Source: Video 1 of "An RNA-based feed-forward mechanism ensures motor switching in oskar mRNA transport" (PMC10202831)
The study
The authors ask how the motors dynein and kinesin-1 are coordinated on oskar mRNA-protein particles (RNPs), and what the RNA-binding proteins Staufen and Egalitarian do in this, using Drosophila egg chambers, ooplasmic extracts and purified components.

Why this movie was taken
It is the control (control RNAi, targeting the white gene) for a comparison with staufen RNAi. Cytoplasm from stage 9 oocytes was released onto a coverslip under oil and filmed by TIRF microscopy at 25°C. Green: oskar-MS2 RNA bound by MCP-GFP, so spots are oskar RNPs and brightness reflects relative RNA content. Magenta: EB1-mCherry, labelling growing microtubule plus ends. Single panel; acquired at 20 frames/s, played back at 120 frames/s; printed clock 0.0 to 28.5 s. The file has fewer frames than that rate would give, so the clock is the safer guide. Scale bar 5 µm. The dark area at lower left is not identified by the paper or a label.

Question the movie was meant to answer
Do individual oskar RNPs move in control extract, and if so how, and in which direction relative to microtubule polarity?

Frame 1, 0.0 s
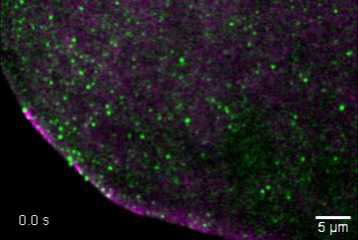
The system is cytoplasm released from a stage 9 Drosophila oocyte, in which motors can still carry oskar mRNPs along microtubules. In the intact oocyte, oskar RNA made in the nurse cells is brought in by dynein, a minus-end motor, then moved to the posterior pole by kinesin-1 along a weakly plus-end-biased microtubule network, so that Oskar protein is made only where the germ plasm will form. Both motors can sit on the same RNP, so one must be restrained when the other works. Staufen, an RNA-binding protein, is present here, and this control sets the baseline for its loss. EB1 rides growing plus ends, so its moving comets will give each track's polarity.

At this moment many separate oskar RNPs are scattered through the extract, and their unequal MCP-GFP brightness suggests that they carry different amounts of RNA. Some lie at the boundary with the dark area, which is probably the edge of the spread cytoplasm. EB1 is concentrated in streaks along that boundary, perhaps on microtubules gathered there, though cytoplasm piled up at an edge could look similar. In the interior EB1 is mostly diffuse, with a few faint short streaks that may be growing plus ends. A single frame cannot separate transported RNPs from diffusing or stuck ones, or give track polarity.

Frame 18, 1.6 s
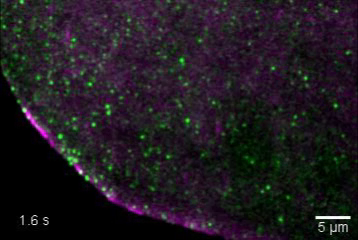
The extract has a large anchored population of oskar RNPs and a small moving one. Most bright RNPs, including a close pair near the boundary and another deeper in the interior, keep their places for the full 1.6 s. Free particles this small should jitter or leave the TIRF layer, so these are probably held on microtubules, other cytoplasmic material or the glass.

Two RNPs travel toward the boundary while these neighbours stay still. One, several micrometres inward of it, moves about 1 µm at roughly 0.7 µm/s along a straight line, which suits a motor run. A very bright one, far from the boundary, shifts about 1.2 µm between 0.4 and 1.3 s, then stops; that could be a short run and pause, or diffusion between attachments.

Interior EB1 streaks begin to shift by a few tenths of a micrometre, as growing plus ends would at about 0.3-0.4 µm/s. None lies behind or ahead of a moving RNP closely enough yet to name a motor.

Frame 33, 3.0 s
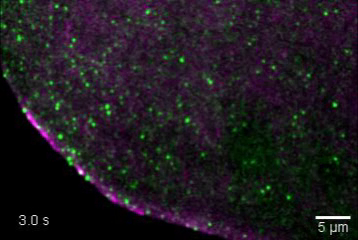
One oskar RNP now runs along a path whose polarity EB1 can suggest. Between about 1.2 and 3.0 s it moves some 1.6 µm obliquely toward the boundary at about 0.9 µm/s and ends beside an anchored RNP. An EB1 comet lies just ahead of it and advances the same way more slowly, so if both share a microtubule the RNP is moving toward the plus end, as kinesin-1 would carry it. A neighbouring, oppositely oriented microtubule could mislead.

Far from the boundary, a dim RNP also runs about 1.5-2 µm away from the boundary at close to 1 µm/s. No comet marks its track, so its motor is unknown. Anchored RNPs around both hold still, which excludes bulk flow.

EB1 in the interior is on growing microtubules: a faint streak beside the EB1-poor area has advanced about 1 µm since the start, near 0.4 µm/s, while the boundary streaks also begin to move along the edge.

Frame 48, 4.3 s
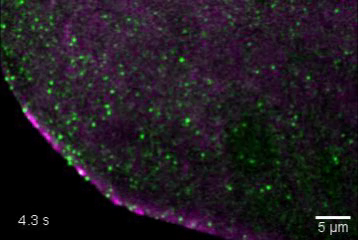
Motor runs in the extract start and stop independently while most oskar RNPs stay anchored. The dim RNP that was running away from the boundary, far inside the extract, completes about 2.4 µm and pauses at about 3.6 s. It brightens there, probably because it sits closer to the glass. Meanwhile the RNP that began moving toward the boundary from several micrometres inside continues in the same line, covering about another 0.7 µm at 0.5-0.7 µm/s. A single motor-driven cargo that pauses without turning back would explain both better than diffusion.

The deep close pair, many bright neighbours and the RNP at the end of a boundary EB1 streak keep their places, so the cytoplasm is not flowing.

The EB1 streak beside the EB1-poor area continues to advance at about 0.4 µm/s, so it marks a growing plus end rather than a docked, static microtubule. Neither running RNP has a comet on its own line, so their motors cannot be assigned.

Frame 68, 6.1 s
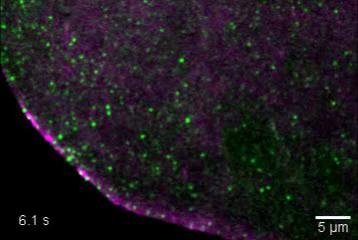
The moving oskar RNPs are mostly paused in this interval, while microtubules keep growing. The RNP travelling toward the boundary ends its run at about 5.3 s after covering roughly 2.6 µm since the start, at about 0.5 µm/s on average. It then leaves the TIRF layer or releases. The one that ran deep in the interior stays within about 0.3 µm of its stopping point throughout, so it probably remains attached to its microtubule with its motor idle or restrained. The deep close pair and the RNP at the end of a boundary EB1 streak also hold their places.

EB1 comets advance in different directions in the interior, at about 0.3-0.4 µm/s, and the streaks along the boundary spread toward its two ends. Growth in several directions means that this extract has microtubules of mixed orientation, so an RNP's heading in the field does not by itself reveal whether it travels toward a plus or a minus end.

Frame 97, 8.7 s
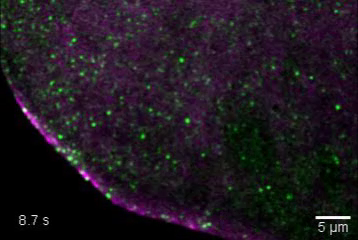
Several oskar RNPs are now being transported. The RNP that had paused deep in the interior resumes at about 6.2 s in its original direction, away from the boundary, and covers nearly 2 µm at about 0.75 µm/s. A pause followed by the same heading is typical of a cargo that stays bound to one track. The brightest mover, which earlier shifted toward the boundary, or a successor at its site, goes the other way along nearly the same line, about 0.8 µm here at 0.3 µm/s. A change of motor could reverse it, but so could a swinging tether.

On the boundary, an RNP starts along the edge at about 7.5 s, behind an EB1 comet that advances in the same direction.

Stable attachment can also end: one member of the close pair nearer the boundary dims by 8.3 s and is gone at 8.7 s, while its partner stays. Detachment or movement out of the TIRF layer fits better than focus drift.

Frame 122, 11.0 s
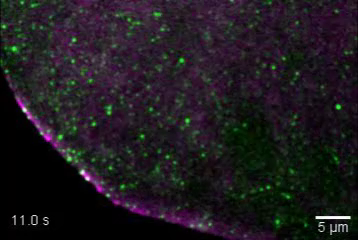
The boundary now gives the clearest polarity evidence so far. An oskar RNP follows the edge at about 0.8 µm/s, having covered almost 3 µm since about 7.5 s, and closes on an EB1 comet that moves the same way at only 0.2-0.3 µm/s. An RNP gaining on a growing end from behind is moving toward the plus end, so kinesin-1 is the likely motor, provided both are on one microtubule. Another RNP nearby runs over 1 µm in the same direction.

Elsewhere, the RNP that ran deep in the interior stops at about 9.3 s and is lost near 10.3 s, after some 4.5-5 µm in two runs. Inward of the edge's far stretch, a dim RNP crosses about 2.3 µm in about 1 s and then halts, faster than the others; its polarity is unknown.

The site vacated by the lost pair member is occupied again by 11.0 s, by a returning or a new RNP.

Two main EB1 groups on the boundary are moving apart, toward its opposite ends.

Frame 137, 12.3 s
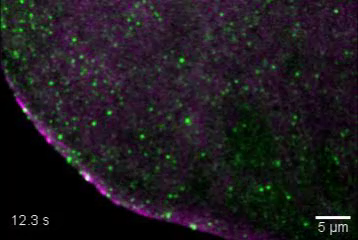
The oskar RNP running along the boundary catches the EB1 comet ahead of it at about 12 s, after roughly 4 µm at 0.8 µm/s, and slows there. A cargo that overtakes lattice laid down behind a growing end, then stops when it reaches that end, is what plus-end-directed transport by kinesin-1 should look like.

In the interior, another RNP has begun a run away from the boundary, about 1 µm by 12.3 s. An EB1 comet lies ahead but grows toward it, so the two are probably on different microtubules and the motor stays unassigned.

Attachment remains reversible. The RNP seen at 11.0 s at the vacated pair site is gone by 11.4 s, while the resident stays put, suggesting a failed capture or a dip toward the glass. Deep in the interior, the brightest RNP drops out at about 12 s and is missing at 12.3 s, although its neighbours stay in focus. It has detached or moved deeper.

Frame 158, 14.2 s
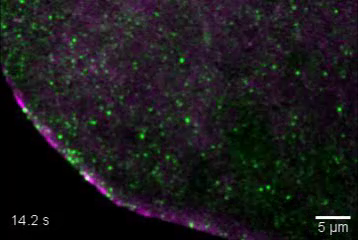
Transport of oskar RNPs continues in the interior. The RNP that set off away from the boundary ends its run at about 14 s, after roughly 2.2 µm at 0.7 µm/s. A second, dim RNP starts at about 12 s and moves some 1.5-2 µm toward the deep close pair at close to 0.8 µm/s. The pair itself holds still, so the runner is driven along a track rather than carried by flow. Neither has a suitable comet for assigning polarity.

Beside the EB1-poor area, a fainter RNP begins to creep along the line where an EB1 comet had passed a few seconds before, in the comet's direction; this suggests plus-end movement, but the signal is weak.

Far from the boundary, the brightest RNP is back at the site where it was missing at 12.3 s, dips again near 13.6-13.9 s and returns. Repeated return to one place favours a tethered RNP moving in depth over detachment.

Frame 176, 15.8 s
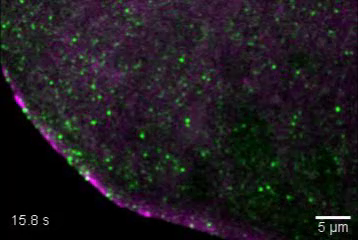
A running oskar RNP reaches anchored ones without moving them. The dim RNP heading for the deep close pair slows after 14 s and arrives beside it by about 15.8 s. The pair does not shift, so the runner probably uses a microtubule that passes close to them. Anchored and mobile RNPs therefore share the same few micrometres of cytoplasm, and the difference must lie in the RNPs and their attachments.

Beside the EB1-poor area, the fainter RNP keeps moving along the path of the earlier EB1 comet and in its direction, for about 1.9 µm since 12.5 s at roughly 0.5 µm/s. This supports plus-end-directed transport, if both used one microtubule.

EB1 comets now advance at about 0.3-0.4 µm/s on several interior microtubules, and the boundary groups continue toward opposite ends. Most bright RNPs stay in place while others bind or leave within a second or less.

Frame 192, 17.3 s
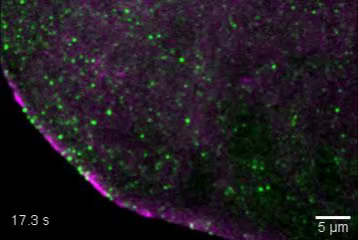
Both of the dim oskar RNPs that were running stop or fade by about 16.5 s, one among the deep close pair and one beside the EB1-poor area. The end of a run there could be release, or movement out of the TIRF layer.

The extract also captures RNPs briefly. A very bright interior RNP, probably rich in RNA, appears at about 16 s, holds its place until 17.0 s and is lost or reduced to a faint remnant at 17.3 s. On the boundary, a bright RNP becomes distinct at about 16 s and creeps along the edge by about 0.4 µm, behind an EB1 group that is moving the same way. That could be slow plus-end movement or an RNP dragged by a sliding microtubule.

The compact interior EB1 patches are growing ends: two near each other advance at about 0.35-0.4 µm/s in different directions, showing that microtubules of different orientation cross in this region.

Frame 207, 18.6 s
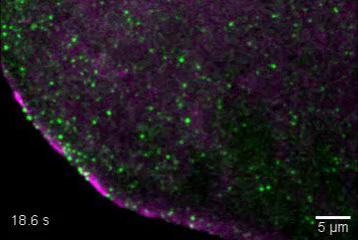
One oskar RNP makes a fast, short run while most others stay anchored. Inward of the boundary's far stretch, an RNP becomes distinct at about 17.5 s and shifts roughly 1.2 µm by 18.2 s, approximately parallel to the boundary. A speed of 1.5-2 µm/s would suit motor transport, but two signals lie there by 18.6 s, so its later path is uncertain. No EB1 comet marks this track.

The RNP on the boundary that began to creep at about 16 s continues slowly, still behind the EB1 group moving the same way. The deep close pair stays put, arguing against bulk flow.

EB1 comets in the interior keep advancing. One that appeared near the top of the EB1-rich interior has by now crossed about 7 µm at roughly 0.4 µm/s, so microtubules in this extract can grow steadily for well over ten seconds, long enough to serve as tracks for the RNP runs seen around them.

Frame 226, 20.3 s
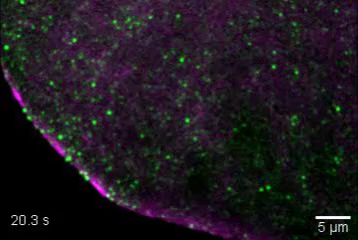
A dim oskar RNP now runs along a microtubule that EB1 has already marked. In the interior, on the line traced by a comet during the previous ten seconds, the RNP sets out at about 18.5 s and has moved about 1.3 µm by 20.3 s, near 0.75 µm/s, in the comet's direction. The comet itself is several micrometres ahead, so the RNP is on lattice behind the growing end and is moving toward the plus end, most likely by kinesin-1. A parallel microtubule of opposite polarity remains possible.

On the boundary, the RNP following an EB1 group slows after roughly 1.3 µm in all.

The deep close pair and many isolated RNPs hold their places. In the oocyte too, most oskar RNPs are stationary at any moment, and in this kind of extract only a minority make linear runs (PMC5286366), so sparse running is expected of a control.

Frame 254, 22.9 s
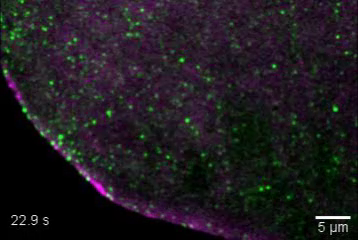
The dim oskar RNP continues along its EB1-marked path, reaching about 3.4 µm by 22.9 s at roughly 0.75 µm/s, always behind the comet. This sustained travel toward a known growing end strengthens the case for plus-end transport by kinesin-1. The RNP is much fainter than many anchored ones, so dim particles, probably with little RNA, can be the mobile ones even in control extract.

Another, brighter RNP far from the boundary moves about 1.3 µm between 20.9 and 22.6 s, at close to 0.9 µm/s, but no comet gives its polarity.

EB1 weakens at some places on the boundary because the comets move on: one group has shifted about 1.3 µm toward one end since 20 s, while the group travelling the other way stays bright. Uniform bleaching would dim both. Where a boundary streak has faded an RNP remains bound, so holding an RNP there does not need a growing end.

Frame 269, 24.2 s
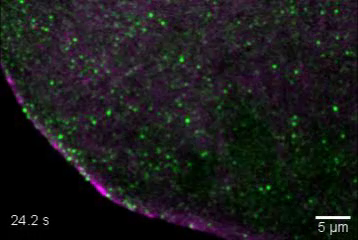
Two bright oskar RNPs begin motor-like runs. One, several micrometres inward of the boundary, leaves its place at about 23.3 s and moves roughly 0.8 µm by 24.2 s, parallel to the nearest stretch of the boundary. A second, farther inside, departs from near an anchored RNP at about 22.8 s and covers more than 1 µm away from the boundary, at close to 0.9 µm/s. Neighbouring anchored RNPs do not follow, so these are separate transport events rather than flow. Their brightness suggests that RNA-rich particles can be carried as well as dim ones. No EB1 comet accompanies either, so the motors are unknown.

The deep close pair stays complete. One member dims briefly around 24.0 s but does not leave, as expected for a held RNP moving slightly in depth.

On the boundary, the EB1 group heading for one end has nearly reached the edge of the field, while interior comets still advance.

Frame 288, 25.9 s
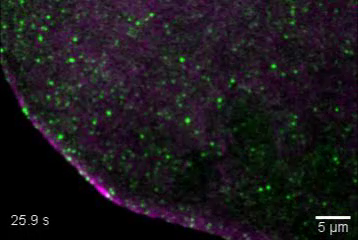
Three oskar RNPs move in directed fashion while their neighbours stay put. The bright one running parallel to the boundary passes over an anchored RNP at about 25 s, slows while the two overlap, and continues. The bright one farther inside slows and stops after about 1.8 µm. A third runs about 1.9 µm away from the boundary between 24.3 and 26.0 s, at about 1 µm/s. It travels on the same line, and in the same direction, as the RNP that ran there at about 11-14 s. Two cargoes using one line so far apart in time suggest a stable microtubule that the same kind of motor follows in one direction.

An EB1 comet beyond the end of that line grew toward these RNPs, so it probably belongs to another microtubule and cannot assign the motor.

The deep close pair is unchanged. Most bright RNPs remain anchored, so motion is still the behaviour of a minority.

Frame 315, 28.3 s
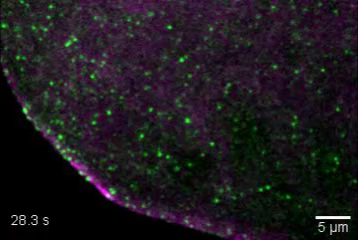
The longest oskar RNP run of the interval is the bright particle moving parallel to the boundary. It separates cleanly from the anchored RNP it had passed, which stays behind, and by 28.3 s has covered about 4.5 µm since 23.4 s, at roughly 0.9 µm/s. Passing a stationary RNP and carrying on in the same line fits processive motor transport and cannot be diffusion or flow.

In the interior, a dim RNP moves about 2 µm from 25.7 s, at about 0.75 µm/s, on the line traced by an EB1 comet that lies about 3 µm ahead and advances the same way. This is again probably movement toward the plus end.

The bright RNP that stopped farther inside at about 26 s only creeps now, and the deep close pair remains complete. A new EB1 streak grows brighter on the boundary from about 26 s, while the comet that crossed about 10 µm of interior has almost stopped.

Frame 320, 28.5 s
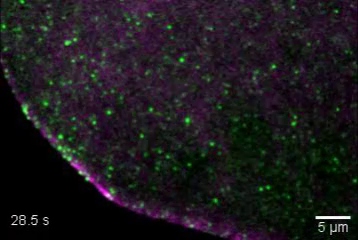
The extract ends with the same two populations of oskar RNPs. The deep close pair and many isolated RNPs are still at their sites, while the bright runner parallel to the boundary is still in view at the end of its path of about 4.5 µm. Inward of the boundary, a bright RNP is absent at 28.4 s, distinct at 28.5 s and gone at 28.6 s; so short a visit suits a freely diffusing RNP crossing the TIRF layer or a failed capture. Its presence in the closing view is not a return, because the clock steps back from 28.7 s and this view repeats that of 28.5 s.

Over the whole movie, anchoring and brief binding dominate, but a minority of RNPs make directed runs of about 1-5 µm, mostly at 0.5-1 µm/s. EB1 comets advance on the boundary and in the interior. Where a comet and an RNP share a line closely enough to compare, the RNP moves toward the growing plus end, as kinesin-1 would take it.

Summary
In the intact oocyte, dynein brings oskar RNA in from the nurse cells and kinesin-1 carries it to the posterior, so the two motors must be coordinated on the same RNPs. In this released cytoplasm, which still contains Staufen, most RNPs are anchored: well over a hundred sites stay occupied for more than 80% of the movie, so the extract is not flowing. Others bind for about a second or less. A minority run along straight paths of about 1-5 µm, mostly at 0.5-1 µm/s, with pauses. One covers nearly 5 µm in two runs (about 1-9 s), and another about 4.5 µm past an anchored RNP (23.4-28.5 s). Microtubules grow throughout: EB1 comets advance at about 0.2-0.45 µm/s in the interior, one for about 10 µm, and along the boundary toward both of its ends.

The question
Individual RNPs do move in control extract, by directed, interrupted runs against an anchored background. Direction is answered for a few. At about 1-3, 7.5-12, 12.5-16, 18.5-23 and 25.7-28.3 s, an RNP runs behind an EB1 comet on the same line and in its direction; the one on the boundary catches its comet. All five therefore probably move toward the plus end, as kinesin-1 would carry them, and no minus-end run could be assigned. The interior three after 12 s are dim, an oppositely oriented neighbouring microtubule could mislead, and most runs have no usable comet. Five is too few for a ratio; in earlier wild-type extracts plus-end runs outnumbered minus-end runs about two to one (PMC5286366). Staufen's effect needs the RNAi comparison and many tracked RNPs.

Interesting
1. Two RNPs run on the same line in the same direction 13 s apart (10.6-14 and 24.3-26 s). They probably share a stable microtubule and the same kind of motor. Confidence is moderate; labelled tubulin, and the assay with kinesin-1 removed, would test it.

2. EB1 comets on the boundary move apart toward its opposite ends, while several RNPs on the same edge stay fixed. Microtubules of opposite polarity probably lie along the edge, rather than cytoplasm piled up there. The movement is clear; what aligns the microtubules is not known. Confining extract in chambers of different shape would show whether the edge guides them.

3. One interior zone stays poor in EB1 but keeps a diffuse signal in the MCP-GFP channel throughout; a smaller one nearby loses both signals between 0 and 16 s and partly recovers by 26 s. The first may be a nucleus or autofluorescent yolk; in the second, something such as a yolk granule or droplet may be pushing cytoplasm out of the TIRF layer. The signals are clear, the identities unknown; DNA and lipid staining, and an extract without MCP-GFP, would distinguish these.

